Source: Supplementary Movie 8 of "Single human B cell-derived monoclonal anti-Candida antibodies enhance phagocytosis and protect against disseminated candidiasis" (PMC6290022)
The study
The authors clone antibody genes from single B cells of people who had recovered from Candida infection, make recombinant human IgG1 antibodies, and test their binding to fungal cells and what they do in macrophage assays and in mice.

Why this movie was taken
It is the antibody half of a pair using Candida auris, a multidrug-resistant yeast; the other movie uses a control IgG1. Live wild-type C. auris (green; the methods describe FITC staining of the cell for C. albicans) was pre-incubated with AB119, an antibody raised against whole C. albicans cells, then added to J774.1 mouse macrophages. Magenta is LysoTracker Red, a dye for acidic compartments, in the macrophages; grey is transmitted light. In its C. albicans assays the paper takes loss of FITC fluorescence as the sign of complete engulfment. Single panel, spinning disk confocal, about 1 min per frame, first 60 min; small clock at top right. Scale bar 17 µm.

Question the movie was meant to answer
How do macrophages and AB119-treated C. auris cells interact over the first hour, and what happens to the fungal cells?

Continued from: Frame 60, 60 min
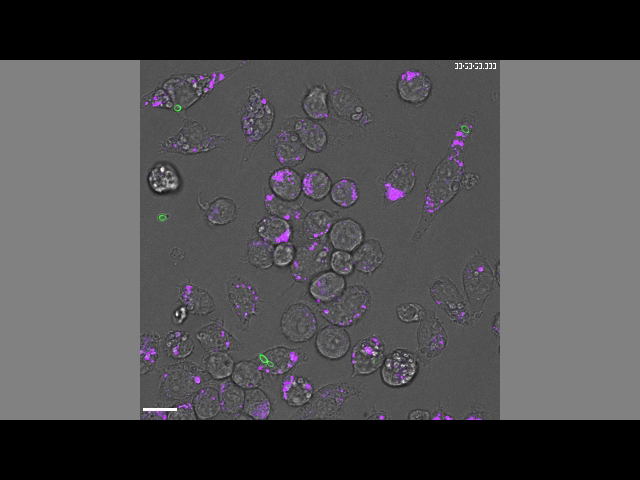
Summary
J774.1 macrophages capture *C. auris* by contact and active reaching, then probably enclose it in phagosomes. AB119's Fc tails could engage Fcγ receptors, but the antibody itself is unlabelled. One macrophage is already heavily loaded at 0 min. Single yeasts often lose FITC within a minute or two of contact, while free yeasts stay FITC-positive. Two clumps are taken up: one arrives at 6 min and is divided between two macrophages by 8; a second reaches the other end of the elongated cell at 8–9 min, is enclosed by 13 and loses nearly all FITC together by 14. A left-hand cluster loses FITC by 17 min. Uptake then becomes limited by supply, yet at 59–60 min the long right-hand macrophage still reaches a yeast and pulls it in. LysoTracker rims surround some cargo from 11 min, and two late yeasts are replaced by LysoTracker-filled bodies within about two minutes (47–49 and 55–57 min). One macrophage divides at 17 min; its two daughters bleb and recover by 35. A loaded macrophage becomes refractile and may be dying.

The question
The movie answers the question partly. Macrophages readily bind AB119-treated yeasts and most contacted yeasts lose FITC. Oval bodies persisting without FITC make engulfment with acid quenching the best reading, although focus also changes FITC (4–5, 7–8 and 39 min). Acidification is well supported for a few yeasts and uneven elsewhere, and some yeasts remain FITC-positive on macrophages at 60 min. The yeasts' fate is not answered: outlines persist, FITC loss does not report death, and there is no viability marker. In the control IgG1 movie macrophages also capture yeasts, and single ones also lose FITC within a minute or two of contact, so fast loss is not specific to AB119. Two differences may matter. Control yeasts are mostly single: objects bigger than about three yeasts make up about 4% of FITC area in the first 14 frames, against half here. Visible FITC also lasts longer there, the average for frames 15–30 being 87% of that for frames 1–14, against 11% here. With one field each, and different yeast supply and staining appearance, these are leads, not measured effects of AB119.

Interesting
1. Yeasts swap FITC for a yeast-sized LysoTracker fill in about two minutes. I am fairly confident of the order. Whether the dye fills a phagosome or enters a permeable yeast is open; a phagosome membrane reporter with a fungal viability dye would separate these.

2. Clumping with AB119 suggests cross-linking by a bivalent antibody, which would deliver cargo in bulk and could explain why ten yeasts lose FITC together. Confidence is moderate, because some *C. auris* isolates aggregate unaided (PMC10035925). Comparing intact IgG with monovalent Fab, and counting clumps before macrophages are added, would test it.

3. The left-edge loaded macrophage rounds, becomes refractile and loses nearly all LysoTracker by 33 min. Death after heavy uptake is possible but rests on one cell, and rounding moves vesicles out of focus; the other heavily loaded cell keeps LysoTracker to 60 min. Propidium iodide and graded yeast loads would test it. The bright refractile bodies at the left-hand cluster macrophage repeatedly move between its centre and its edge, so their place outside it at 60 min is weak evidence for expulsion, which is rare but known for *C. albicans* (PMC3430864). Counterstaining external yeasts would decide.

